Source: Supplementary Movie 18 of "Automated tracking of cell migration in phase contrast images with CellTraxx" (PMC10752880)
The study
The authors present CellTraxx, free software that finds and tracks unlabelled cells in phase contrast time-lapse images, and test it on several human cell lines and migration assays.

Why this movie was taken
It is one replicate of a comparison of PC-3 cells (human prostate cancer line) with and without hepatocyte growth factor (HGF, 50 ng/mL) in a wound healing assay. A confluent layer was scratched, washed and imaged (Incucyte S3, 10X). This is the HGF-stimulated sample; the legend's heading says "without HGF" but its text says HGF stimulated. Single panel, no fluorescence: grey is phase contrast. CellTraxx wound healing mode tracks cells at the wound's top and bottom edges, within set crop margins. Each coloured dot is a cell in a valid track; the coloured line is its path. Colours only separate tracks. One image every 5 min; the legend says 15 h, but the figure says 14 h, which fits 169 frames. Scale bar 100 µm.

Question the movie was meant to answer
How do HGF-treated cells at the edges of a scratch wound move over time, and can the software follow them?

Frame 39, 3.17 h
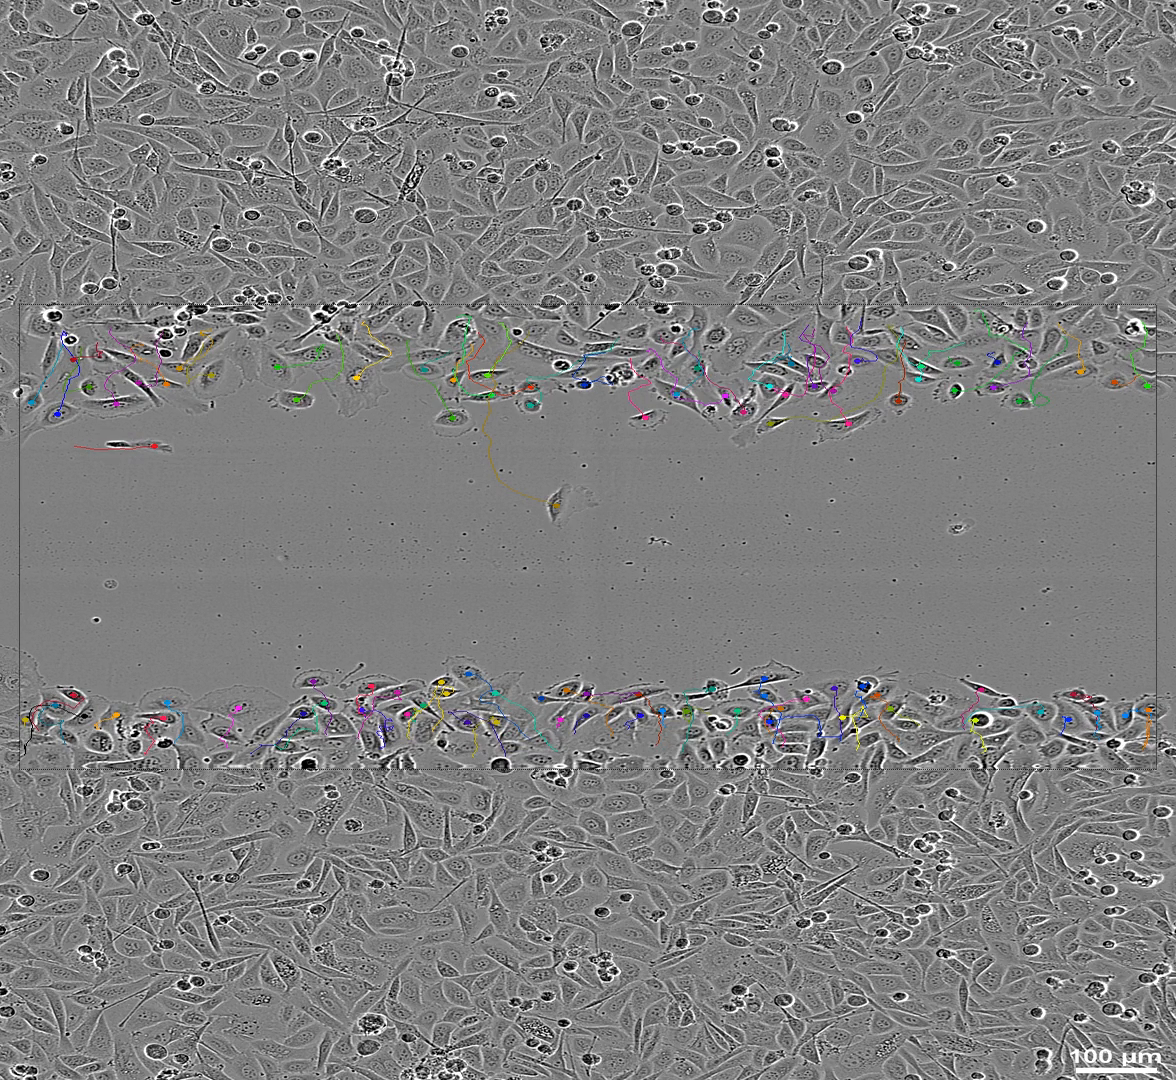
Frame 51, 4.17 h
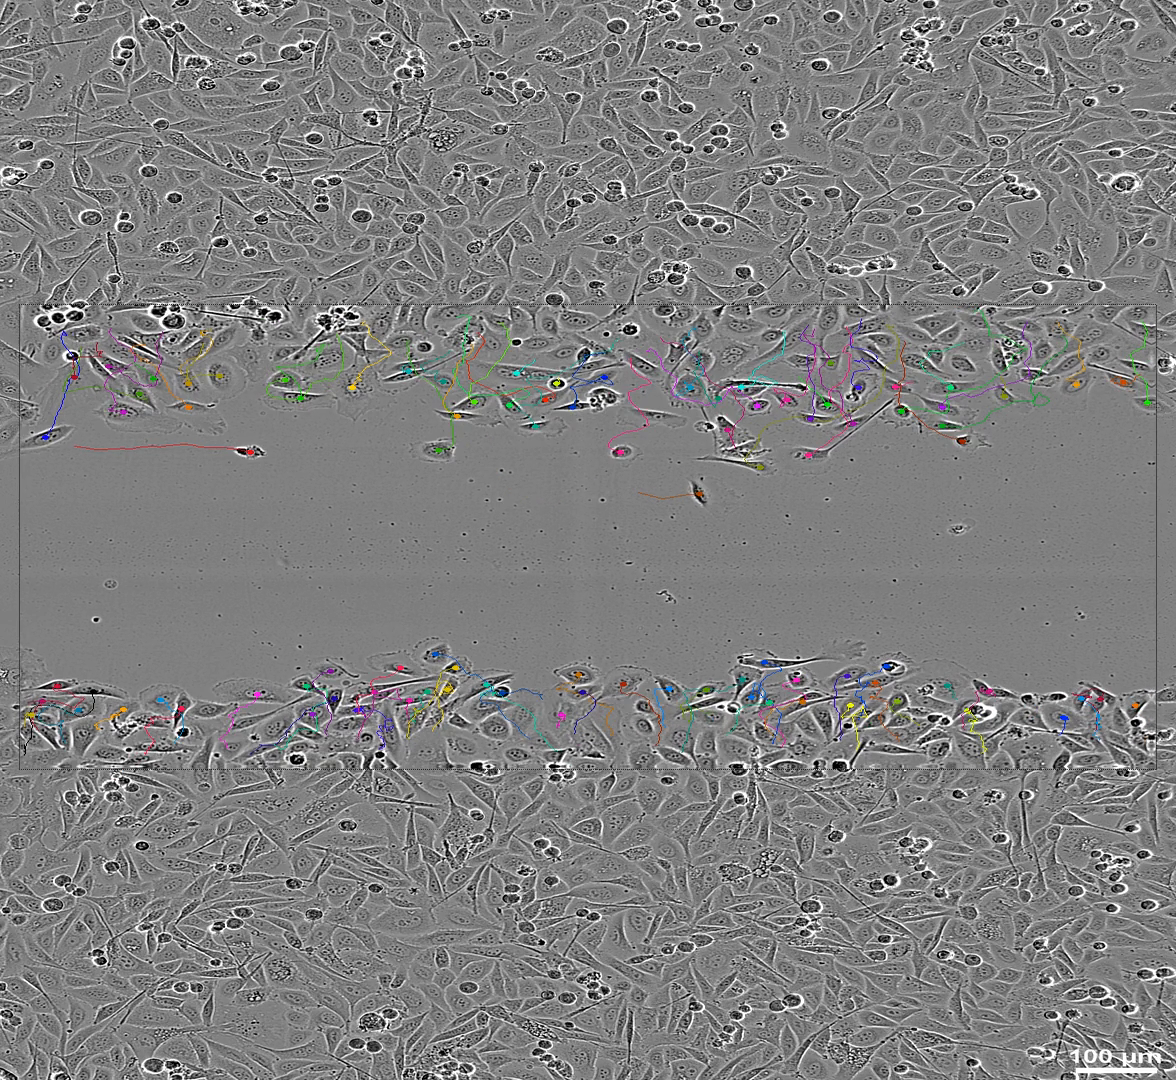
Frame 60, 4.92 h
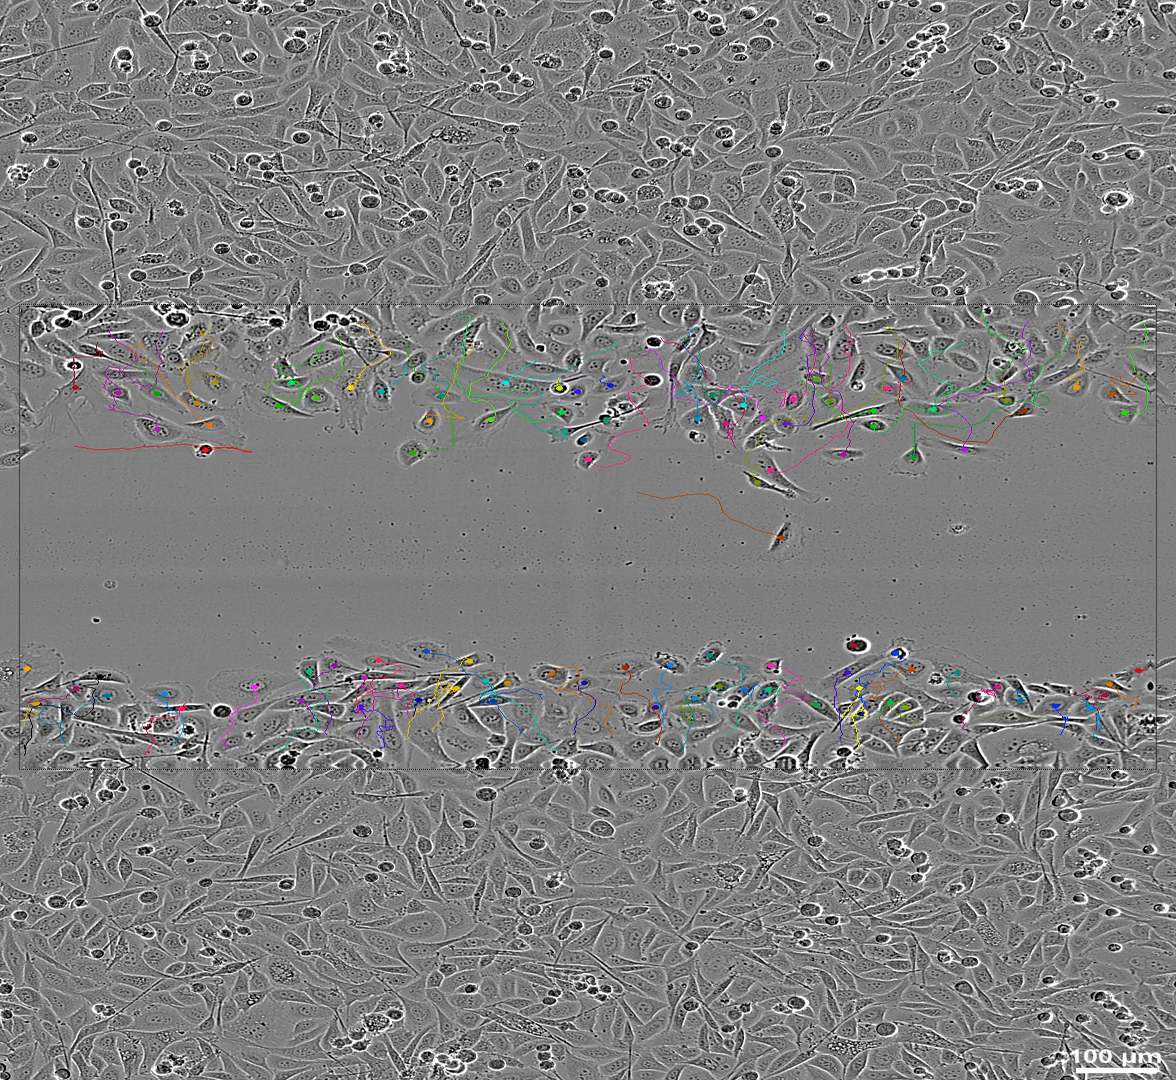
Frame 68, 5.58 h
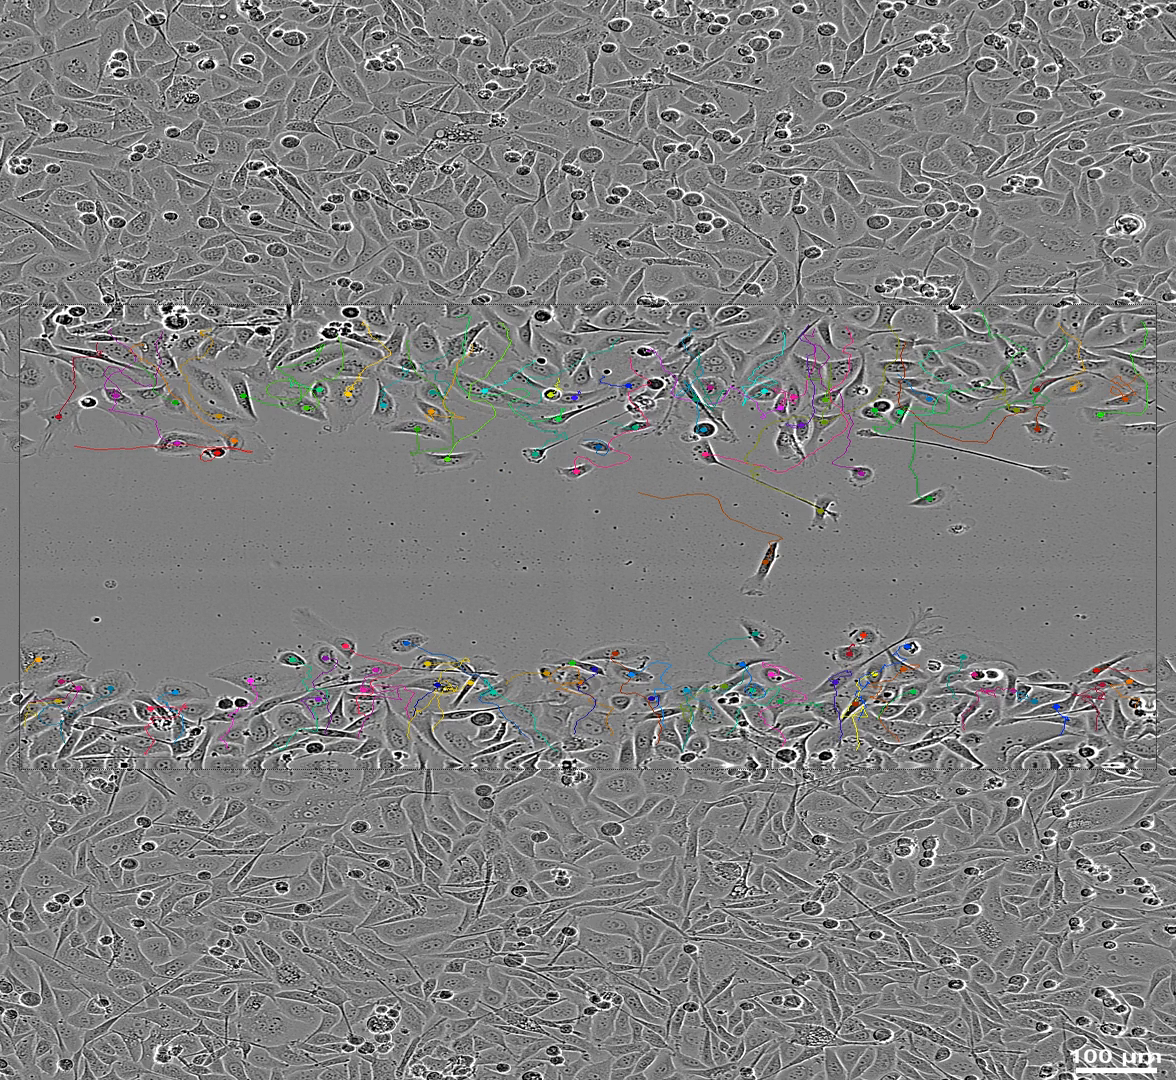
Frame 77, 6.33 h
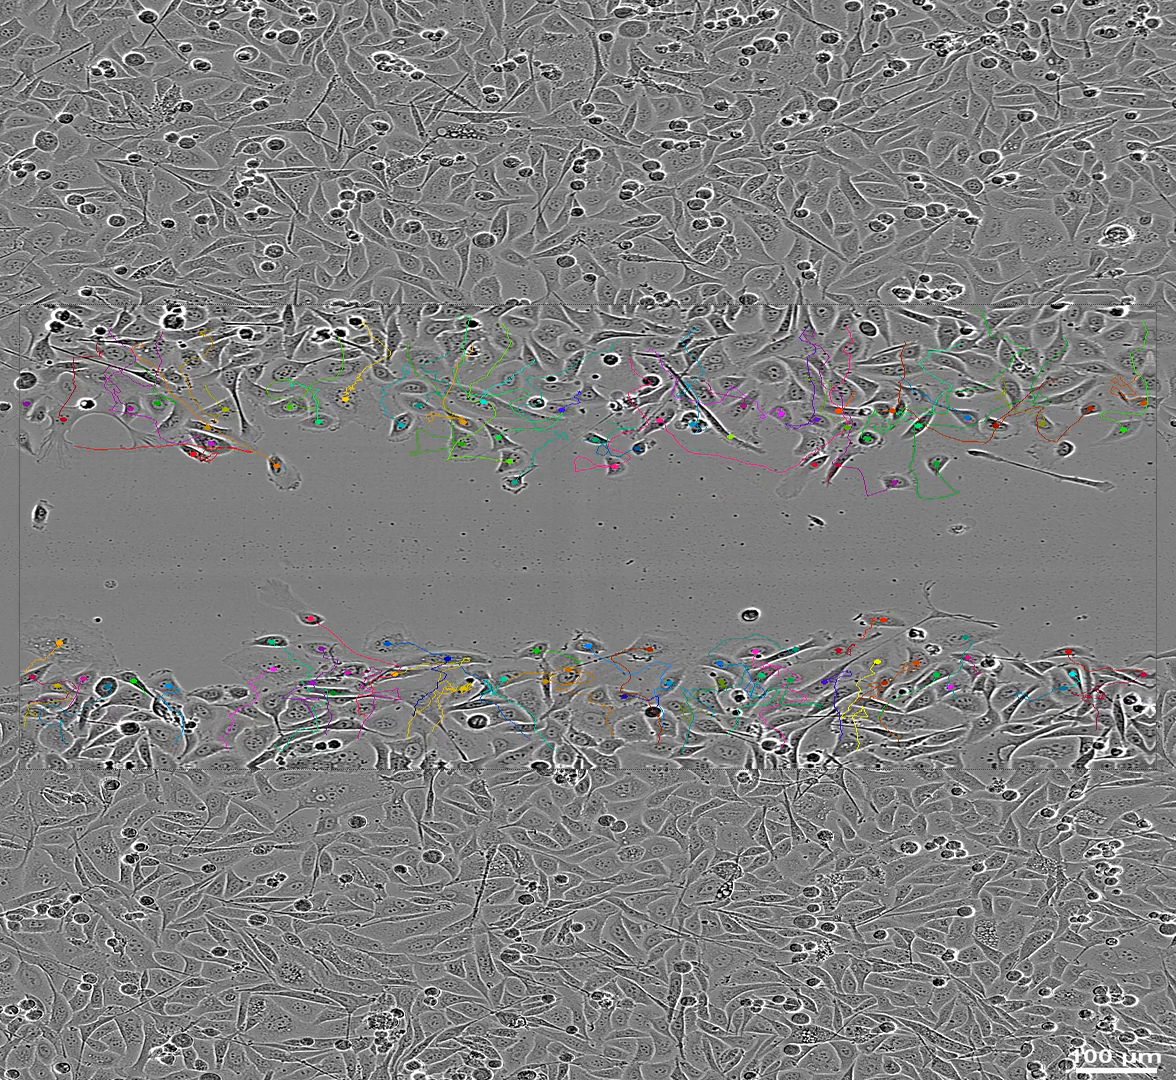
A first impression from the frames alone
A cell entering mitosis snaps to the tip of its own protrusion and divides ahead of the front. Frames: the cell extends a long protrusion with a ruffled tip (4.0-4.33 h). Within about one 5 min interval its body is a sphere near the former tip, about 80 µm away, and it splits there by about 5.25 h. This displacement is far faster than any crawling reported in the notes. Established: cells dismantle most adhesions at mitotic entry, and retained adhesions can bias where the cell rounds. Inference: if rear adhesions fail before front ones, rounding tension could carry the body to the leading edge, so division would place daughters in the gap without crawling. The cell that rounded near 8.3 h left a remnant of its old front stuck ahead of it, so the release order may vary between cells. The notes report the recoil and the division but not this possible way of advancing.

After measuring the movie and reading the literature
Some dividing cells snap along their arm
In this movie two stretched cancer cells each sprang about 80 micrometres along their own long arm within five minutes, became a ball and divided there, but other dividing cells moved little or sprang to the opposite, thinner end, so no general forward rule is shown.

Limits first. No adhesion marker or faster imaging exists here, recoils of non-dividing cells were not measured, and displacement was not measured without selection. Cause is untested.

A cell about to divide lets go of the dish and becomes a ball. The question is where. One stretched cell at the lower wound edge holds a long arm ending in a spread hand, its tail already drawn in. Five minutes later body and arm are gone and a ball sits near the former hand, with a strand ahead of it; it divides at 5.25 h. The body moved about 78 µm, while the background moved by about a pixel. A dark rod beside the cell's rear reappears on the ball, so this is the same cell. The observation stands.

A second cell at the opposite edge does the same at about 9.1 h: 82 µm in five minutes, still joined to its collapsing hand, and it divides later. These are 2 of 6 isolated dividing cells in this gap. Two others shifted 17-30 µm towards their fronts, one moved about 10 µm with unclear polarity, and one rounded roughly in place. Cells in the sheet also appeared to round in place, by eye only.

The interpretation is partly right. In both large jumps the tail had drawn in first, as the first reader proposed. But a forward rule is not supported. Among 14 chosen close-ups, 4 jumped more than 30 µm at rounding: 2 to the hand and 2 to a thin end, one of these away from its ruffled side. The wound movie without HGF gave 0 of 3. One large jump came from an untreated sparse cell, so HGF is not required, though its effect on frequency is open. The jump hardly closes the gap: both large ones ran along the wound, gaining 10-14 µm inward.

The simplest reading is that the body rounds onto whatever anchorage is left. This is inference. Ordinary tail recoil just before mitosis remains a serious rival: one cell collapsed about 51 µm forward before it became a ball, then drifted about 24 µm back.

The parts of the source paper that were opened, including Fig. 8, treat division only as a tracking matter; its supplementary figures were not opened. The nearest known behaviour is mitotic somal translocation of outer radial glia. What is left as new is a few carcinoma cells doing something similar in outline, without a fixed direction. The test is to label adhesions and image every 10-30 s.

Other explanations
1. The sphere is another cell: against, the body vanishes in the same interval, a remnant joins the sphere in A and E, the rod travels with A, and both divide. Under 3%.
2. Stage jump or missing frame: drift at most about 1.5 px around A (not measured around E, where neighbours stay put by eye). Under 1%.
3. Tracking artefact: the event is in the phase image; the tracks themselves break (A changes from blue to red, E's yellow mark appears to pass to a neighbour).
4. Ordinary tail recoil of a migrating cell shortly before mitosis: a live rival, about 30%. For: both tails drew in before the jump; a Movie 16 cell collapsed about 51 µm forward in the interval BEFORE it became a sphere (frames 25-26), moved only about 5 µm at rounding, then drifted about 24 µm back (frames 27-28). Against: in A and E jump and rounding share one interval. 5-10 min sampling cannot decide, and non-dividing recoils were not measured.
5. A leading-end rule: large jumps split 2 to 2; not supported as general.
6. HGF-specific: one large jump occurs without HGF, so HGF is not required; whether HGF changes frequency or direction was not tested. Large forward jumps were seen only with HGF (2 main, 0 of 3 measured in Movie 17), too few to conclude.

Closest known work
PMC7467727 (passage opened), nearest: outer radial glia undergo mitotic somal translocation, the nucleus moving rapidly along the basal process before mitosis (cited there to Hansen 2010). Same: rapid movement along a long process just before division. Differs: neural progenitors with a set direction. Left as new: a few PC-3 carcinoma cells on a dish do something similar in outline, without a fixed direction.
PMC4910015 (passages opened): in HeLa cells, edge retraction during mitotic rounding, measured by angle from the nucleus, predicts the spindle axis. Same: uneven retraction at rounding. Differs: spindle axis; the passages read report no body displacement.
Abstracts only: PMC9106588 (CDK1-driven kindlin loss dismantles adhesions at mitotic entry); PMC10165398 (partial adhesion loss triggers interphase rounding, relevant to rival 4); PMC4872764 (HT1080 and MDA-MB-231 division shape and axis in 3D).
Four searches of open titles and abstracts were made (two returned mostly the same papers); none reports such jumps in carcinoma cells, which is weak evidence of absence.

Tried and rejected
Template detection of new persistent spheres (positive control: cell A found with onset at frame 55), then hand reading. A first split filter returned mainly crowded or false candidates. A first all-movie run printed nothing and was rerun. One Movie 15 close-up was cropped at the wrong place (candidate 9 of other6) and is not counted. No unbiased statistic was made: overlays hide nuclei, polarity is often unclear, most montage candidates are not divisions, and Movie 15/16 distances use about 76 px per 100 µm read off a contact sheet of Movie 16. The claim that the 8.3 h cell shows a different release order was rejected: its body also moved forward, towards the remnant.
Measurements against a forward rule: Movie 16 frames 23-24, about 38 µm away from the ruffled side; Movie 15 frames 8-9, about 47 µm to a thin end; Movie 16 frames 7-9, about 13 µm to a thin end; Movie 15 frames 19-20, about 8 µm to a thin end; Movie 16 frames 27-28, about 24 µm back after rounding; two Movie 17 cells with little shift at rounding (frames 85-88, about 5 µm; frames 159-160, about 3 µm, or 11 µm from 158). For it: Movie 17 frames 118-119, about 14 µm; Movie 16 frames 23-25, about 20 µm to the ruffled end.

